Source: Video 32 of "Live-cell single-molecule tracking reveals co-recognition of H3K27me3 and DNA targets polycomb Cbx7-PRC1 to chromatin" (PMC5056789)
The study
The authors label single Cbx proteins, subunits of the Polycomb complex PRC1, in living mouse embryonic stem cells and track them in normal and mutant cells to study how they bind chromatin.

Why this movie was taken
It belongs to the residence-time experiments. The cells lack Ring1a and Ring1b, core PRC1 subunits needed to assemble the complex (Ring1a knockout; Ring1b deleted with 4-hydroxytamoxifen). They stably express Cbx7 fused to HaloTag at a low basal level, labelled with the dye JF549 (shown in green); small bright spots are individual labelled molecules. Inclined thin-sheet (HILO) illumination, single panel. Each exposure is 30 ms followed by 170 ms of dark, so one frame every 0.2 s, for 49.8 s by the printed clock. The dye can bleach during filming. There is no separate nuclear or DNA marker. Scale bar 2 µm.

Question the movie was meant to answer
How long do individual Cbx7 molecules stay in one place when Ring1a and Ring1b are missing?

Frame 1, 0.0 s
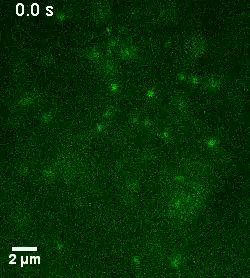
Cbx7 is the chromatin-reading subunit of canonical PRC1. From other work, its chromodomain binds H3K27me3, the mark PRC2 deposits, and can also contact RNA; together with a neighbouring AT-hook-like motif it also binds DNA (PMC5621756). A C-terminal box docks onto Ring1a or Ring1b, which connect Cbx7 to the Pcgf and Phc subunits and ubiquitinate H2A, helping keep developmental genes silent in stem cells. Here both Ring1 proteins are gone, so Cbx7-HaloTag should be unable to join PRC1 but keeps its own histone and DNA contacts. H3K27me3 may itself be reduced, because in other stem cells loss of H2A ubiquitination displaces PRC2 (PMC7033561). The experiment asks whether what remains is enough to hold Cbx7 on chromatin, and for how long.

At the start, about twenty Cbx7 molecules show as separate spots, several of them compact and bright. Those moved little during the 30 ms exposure, as expected if they are attached to chromatin, so some Cbx7 probably still binds without Ring1. Fainter, blurred patches probably come from molecules diffusing during the exposure or lying out of focus. The spots are densest in the upper centre but extend across most of the 20 µm field, and no marker shows where a nucleus ends. One frame cannot give a residence time; that depends on which spots persist in place, and bleaching can also end a spot.

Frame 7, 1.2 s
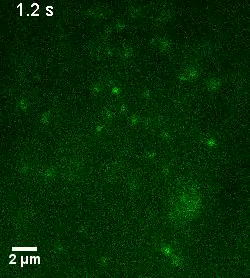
Some Cbx7 molecules stay attached without Ring1, while others are lost within about a second. Of the two brightest neighbouring molecules in the upper-central group, one persists for the whole 1.2 s and shifts only about 0.2-0.3 µm. A third, to their lower right, hardly moves, so the shift is not drift of the whole field and probably reflects local chromatin motion. A freely diffusing nuclear protein would typically travel farther than this between exposures, so these molecules are probably chromatin-bound, supporting the earlier reading.

The other bright neighbour holds its place through 0.8 s, then drops abruptly to a faint trace at most by 1.0 s. Unbinding, bleaching or a move out of the light sheet would look alike here. A new molecule appears beside the persistent one at 0.8 s, for one exposure only; at 1.0 s that place is empty and a spot of similar brightness lies about 0.8 µm farther out, still there at 1.2 s. That looks more like a mobile molecule that then slows or binds than like binding at the first site. The survivors have been bound for at least 1.2 s; their full residence times are still open.

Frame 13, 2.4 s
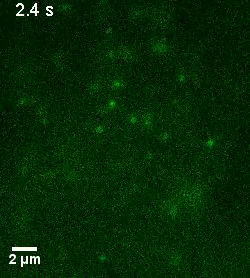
Without Ring1a and Ring1b, a subset of Cbx7 molecules continues to hold on through this interval. The compact molecule at the right of the group and two in its lower centre appear in every exposure since filming began and lie within about 0.1 µm of the same place at 1.2 and 2.4 s, which fits chromatin binding for at least 2.4 s. The bright molecule followed from the start is now at 2.4 s, but it moved about 0.5 µm, mostly between 1.4 and 1.8 s, while those neighbours stayed. That is a lot for chromatin motion alone, so my earlier explanation is weaker; a short hop between nearby sites is also possible.

Just below it, a fainter molecule holds until 2.0 s, then a spot appears about 0.8 µm away by 2.2 s and stays. This could be release and rebinding, or one molecule replacing another.

At the upper right, a blurred molecule fades by 1.6 s, leaving its compact neighbour in place, and another is gone by 2.2 s. Unbinding, bleaching and loss of focus remain indistinguishable.

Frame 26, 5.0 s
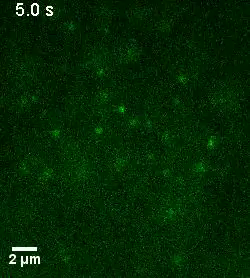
Without Ring1, a few Cbx7 molecules now prove to be long-lived binders. The right-hand molecule and the two in the lower centre keep their places within about 0.2-0.3 µm and have been visible since the first exposure, so they have stayed at least 5 s. The compact one at the upper right also holds, though it flickers. H3K27me3 or DNA contacts of Cbx7 could provide this hold, but the movie does not test which.

The two bright central molecules behave differently. The upper one holds to 4.2 s, looks broader at 4.6 s and is gone by 5.0 s. The lower one stays within about 0.2 µm until 4.2 s, then moves nearly 0.9 µm between 4.2 and 4.8 s and settles. Exactly one spot is seen in each exposure on the way, dimmer in transit and then as bright as before, so a local move of one molecule, such as release and quick rebinding, is likelier than replacement; its neighbours stay, which rules out drift.

A new molecule, above and left of these two, holds from 4.6 to 5.0 s, probably a brief contact.

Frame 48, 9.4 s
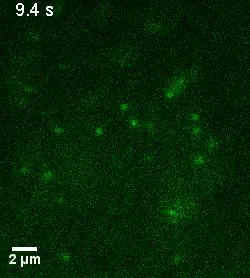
Many of the Cbx7 molecules bound at 5.0 s stay bound for another 4.4 s without Ring1, so stable attachment is not limited to one or two. In the centre, the bright molecule, its lower-right neighbour and the one to their lower left keep their places, and the last two have now been held for at least 9.4 s. Others hold at the lower left and near the bottom. The far-right molecule also keeps its place but loses about half its brightness. Small shifts differ between neighbours, which fits local chromatin motion.

The next molecule to the right in the centre is seen at its place throughout, brightest at 5.6-8.6 s and faint at 9.4 s. It has also been there since the start, so these slow changes point to movement in depth rather than repeated binding.

New molecules arrive at the right from 8.0 s but change position by up to a micrometre, more like brief contacts or mobile molecules than stable binding. At the upper right, a new molecule holds from 7.4 s in line with two that have kept their places since the first second, so the 9.4 s streak is probably neighbouring bound molecules, with others diffusing among them.

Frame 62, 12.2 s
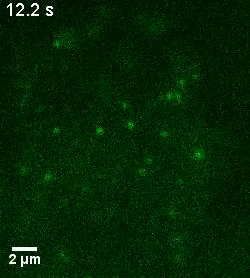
Without Ring1, Cbx7 now separates more clearly into long-held and quickly exchanging molecules, and two long holds end. The three central ones (upper, its lower-right neighbour, and the one to their lower left) stay within about 0.3 µm through 12.2 s; the last two have been there since filming began, so they reach at least 12 s if neither was replaced. Three more hold toward the lower left.

The central molecule that faded at 9.4 s is sharp again at 9.8 s, so the fading was not its loss; it disappears between 10.2 and 10.4 s, after at least 10 s. The far-right molecule, also held for about 10 s, blurs, shifts and is gone by 10.2 s. Its loss of brightness beforehand makes movement out of the light sheet as plausible as unbinding.

Contacts elsewhere are shorter. Close to the lower-left central molecule, one appears faintly at 9.6 s, holds its place and is gone by 11.0 s, probably a binding event of about a second. Other molecules at the right shift or vanish and that region is empty by 11.8 s; a bright new arrival is there at 12.0-12.2 s. The upper-right streak stays in place and resolves into separate spots, favouring clustered bound molecules.

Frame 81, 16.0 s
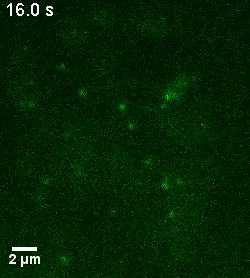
Cbx7 now gives clear losses from the long-held class, while part of that class keeps holding without Ring1. Of the three central molecules, the lower-left one is sharp and in place at 14.4 s and absent at 14.6 s. It had been there since the start, so it lasted over 14 s; a loss this quick, at full brightness and without drift, fits release or single-step bleaching. The other two keep their places: the lower-right one has now been held for 16 s since filming began and the upper one for over 11 s since it settled, assuming no replacement. A molecule farther left, held since 4.4 s, dims and is gone after 15.4 s.

Quick exchange continues. The bright arrival at the right is already gone at 12.8 s, and a spot at the left is seen only at 15.4 s, both probably brief contacts.

The upper-right streak looks more diffuse at 16.0 s, but three places along it stay occupied within about 0.3 µm and further spots come and go beside its lower end. That still favours a cluster of bound Cbx7 molecules with others exchanging around them, too crowded for single-molecule timing.

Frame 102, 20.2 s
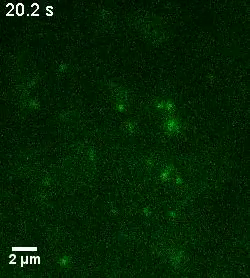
Without Ring1, the most stable Cbx7 molecules keep their hold while contacts nearby turn over in seconds. The two remaining long-lived central molecules stay within about 0.2 µm; the lower-right one, dimmer at 20.2 s, has now been held for 20 s since filming began and the upper one for over 15 s, if neither was replaced. Molecules at the lower right and lower left also hold through this interval.

A bright molecule beside the central pair is seen only at 17.2-17.6 s and moves nearly 1 µm in that time, blurring at the end, so it is passing rather than bound. Another binds at the lower centre by 17.8 s and keeps its place through 20.2 s, an intermediate stay of at least 2.4 s. Near the lower-right molecule, spots appear in several places up to about 1 µm apart, suggesting exchange or brief rebinding.

The members of the upper-right streak, long in place, dim and break up together at 16-18 s. Joint loss suits a stretch of chromatin leaving the light sheet better than separate unbinding. A broad patch forms about 2 µm below its former bright end from 16.6 s and brightens by 20.2 s while its centre stays fixed, so it probably contains bound Cbx7 as well as out-of-focus or mobile molecules.

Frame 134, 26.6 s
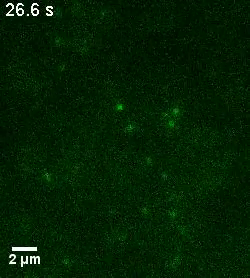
Two Cbx7 molecules keep an exceptionally long hold without Ring1. The central pair stays within about 0.2 µm throughout; the lower-right one reaches nearly 27 s since filming began and the upper one nearly 22 s since it settled, if neither was replaced. The upper one dims for a single exposure at 24.4 s and is bright again in the same place, so that dip was not a release. Two molecules below also hold their places to 26.6 s.

Release and brief visits continue around them. The right-hand member of the lower-right pair is bright at 25.0 s and gone at 25.2 s, through unbinding or bleaching, after more than 20 s at that place. The other member dims by 21.2 s but stays visible at its place through 26.6 s, so it was not lost. A bright molecule at the far right is seen at 25.4-25.8 s and moves 1-1.5 µm between exposures, so it is diffusing rather than bound.

The broad patch sharpens into two or three spots by 24.4-25.6 s and loses its haze by 26.6 s. That favours several nearby Cbx7 molecules, at least one held in place, over one fixed structure.

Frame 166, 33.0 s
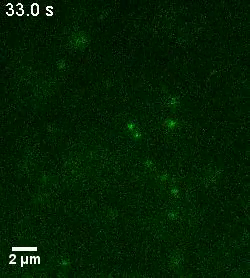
Cbx7 now loses one of its two longest-held central molecules, while the other keeps its grip without Ring1. The upper central molecule is sharp and in place at 30.4 s and gone at 30.6 s, in one step. If one molecule throughout, it stayed nearly 26 s at this place; after so long, bleaching is as plausible as unbinding. Its lower-right neighbour has now been held for 33 s since filming began, again assuming no replacement, and a second Cbx7 settles about 0.9 µm from it by 29.8 s and stays through 33.0 s. The two molecules below also hold, showing that the loss was local.

At the right, the lower spot of the former patch keeps its place for all 6.4 s, supporting bound Cbx7 there. Above it two spots, about 0.9 µm apart, are present together until 28.6 s; one is then lost and the other stays, so this was not a hop. The survivor does move, about 0.7 µm between 31.6 and 32.6 s without vanishing. Lower down, another molecule wanders within about 1.3 µm from 30.2 s onward, moving about 0.25 µm between exposures where the held ones move under 0.1 µm. That is confined diffusion rather than firm binding. Broad, short-lived blurs at the far right are probably diffusing or out-of-focus molecules.

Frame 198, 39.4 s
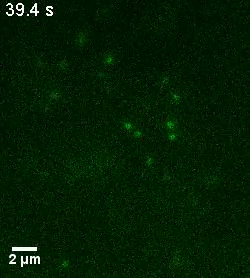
Cbx7 still shows sustained holding alongside rapid turnover without Ring1. Both molecules of the central pair persist through 39.4 s, their separation changing by only about 0.1-0.2 µm. If neither was replaced, the long-lived member has been held for over 39 s since filming began and the later arrival nearly 10 s. The bright molecule to their right has kept its place for nearly 23 s, and both of the fainter ones below the pair are still there, one of them dimmer after 37 s.

Of two molecules farther below, the steady one vanishes after 33.0 s, when it had stayed over 20 s, by unbinding or bleaching; the wandering one fades after 34.2 s. Sites also fill: a Cbx7 appears toward the top at 37.4 s and stays put.

A second molecule visits the bright right-hand one. It is about 0.9 µm away at 37.6 s, the held spot brightens about 1.4-fold at 37.8-38.2 s as if two molecules overlap, and by 39.0 s a separate spot emerges on the other side, 1 µm away at 39.2-39.4 s. If this is one molecule, it paused near the occupied site for about a second while the resident stayed. The upper right-hand molecule now stays within about 0.5 µm.

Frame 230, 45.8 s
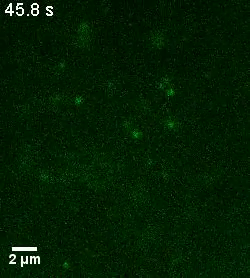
Cbx7 keeps its longest holds almost to the end of the movie without Ring1, while shorter contacts keep turning over. Both members of the central pair stay in place to 45.6 s, so the long-lived one reaches nearly 46 s since filming began, without being lost for a single exposure, and the later arrival nearly 16 s. At 45.8 s the upper-left, long-lived member drops abruptly to a faint trace. The other central molecule's dip recovered, so I would not yet call this a loss. The bright right-hand molecule holds for 29 s, and one near the bottom for the whole 6.4 s. The molecule below the pair dims after 43.6 s but is still in its place.

The arrival toward the top is sharp until 41.4 s, blurs and spreads at 41.6 s and is gone from its site by 41.8 s, so it stayed about 4 s. Blurring first fits release better than single-step bleaching. The right-hand molecule's visitor moves off to about 1.6 µm by 39.8 s and is gone by 40.0 s. A new bright Cbx7 appears at the left at 45.4 s, shifts about 0.6 µm by 45.6 s and is then steady at 45.8 s, probably fresh binding.

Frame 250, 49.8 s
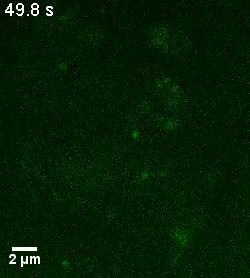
Cbx7 still has a few firm holds without Ring1 when filming stops. The central molecule that remains is the later arrival: it can be followed without a break and has stayed 20 s, ending within about 0.2 µm of where it was at 45.8 s. Its upper-left partner never returns after 45.8 s, so its stay of nearly 46 s ended there, by unbinding or bleaching. The fainter molecule below them, visible since the first moments, is last seen at 47.0 s after nearly 47 s. The right-hand molecule keeps its place for 33 s but ends dimmer and broader, and the bottom one has held its site for about 45 s.

The new molecule at the left holds to 46.6 s, shifts about 0.5 µm at 46.8 s, then dims and is gone by 48.2 s, a stay of under 3 s. Another visits a site below the centre at 47.6-48.0 s, where a fainter molecule was already held. The broad patch at the lower right appears at 48.2 s and moves over a micrometre within 0.6 s, so it is mobile Cbx7, probably out of focus.

Cbx7 thus shows both brief and sustained binding without Ring1, so PRC1 assembly is probably not essential for stable attachment. True residence times need many tracks, bleaching correction and comparison with normal cells.

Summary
Cbx7 normally joins PRC1 by docking onto Ring1a or Ring1b. From other work, its chromodomain binds H3K27me3 and can contact RNA, and with an AT-hook-like motif it binds DNA (PMC5621756). Without both Ring1 proteins, Cbx7 molecules still bound in at least two ways, probably to chromatin.

Some contacts were brief: molecules held a place for about 1-4 s and left (9.6-10.8, 37.4-41.4 and 45.4-48.0 s). Others only passed, moving 0.3-1.5 µm between exposures (17.2-17.6 and 25.4-25.8 s). Many held far longer. Of three central molecules in place at 5.0 s, the lower-left was lost after 14.4 s and the upper after 30.4 s; the third, there since the first exposure, held to 45.6 s. A later neighbour arrived by 29.8 s and still held at 49.8 s, a stay of 20 s. A fainter molecule below them lasted until 47.0 s. Several losses took a single 0.2 s step at nearly full brightness, as expected for single molecules unbinding or bleaching.

Blurred signal persisted, probably from mobile or out-of-focus Cbx7. Clear spots per exposure fell from about 19 to 11, which bleaching could explain without any change in binding.

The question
Partly answered. Without Ring1a and Ring1b, visible stays range from under 2 s to more than 45 s. The clearest long case is the central molecule held from 0.0 to 45.6 s, detected in every exposure and never moving more than 0.3 µm between two of them; it was already there when filming began.

Most stays are short: of 222 spots seen at least twice, about half lasted under 1 s and 18 lasted 10 s or more. These are apparent stays, not a residence time: bleaching and movement in depth shorten them, and an unnoticed replacement would lengthen them. In the paper's wild-type Cbx7 movie, taken the same way, the mixture is similar, with one molecule held for 49.6 s, so this movie shows no obvious loss of long holds; one field each cannot settle a difference. In wild-type stem cells, bleaching-corrected tracking gave Cbx7 a short class near 0.9 s and a long class near 10 s (PMC5970213), while another study found stable binding beyond its bleaching limit (PMC7873255). PRC1 assembly therefore does not seem required for long attachment. Nor does a long hold prove H3K27me3 reading: in the movie of Cbx7 without its chromodomain, clear spots are fewer, but one still holds for 42 s.

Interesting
1. Cbx7 can keep one site for most of the movie. Spots at the upper left and near the bottom are nearly continuous from about 5 s to the end, without a missed exposure after 16 s, which favours one long stay each over repeated binding. Confidence is moderate, since a quick replacement would look the same. Test: longer dark intervals with sparse labelling, alongside an H3K27me3 marker and mutants of the chromodomain and of the DNA-binding motif.

2. Cbx7 may hop locally. Molecules moved 0.5-0.9 µm (1.4-1.8, 4.2-4.8 and 31.6-32.6 s) while neighbours stayed, with a spot in every exposure on the way, which favours movement of one molecule over replacement. Confidence is moderate for the movement, low for release and rebinding as its cause. Test: faster tracking and a labelled chromatin locus.

3. Cbx7 molecules may cluster on one stretch of chromatin. The upper-right streak was several neighbouring places, three of them occupied together from 7.4 s, that faded together at 16-18 s, as if the region left the light sheet. A dense Polycomb-bound region or chance alignment could explain it. Confidence is low. Test: volumetric imaging with nuclear, H3K27me3 and Phc1 markers, comparing HaloTag alone.

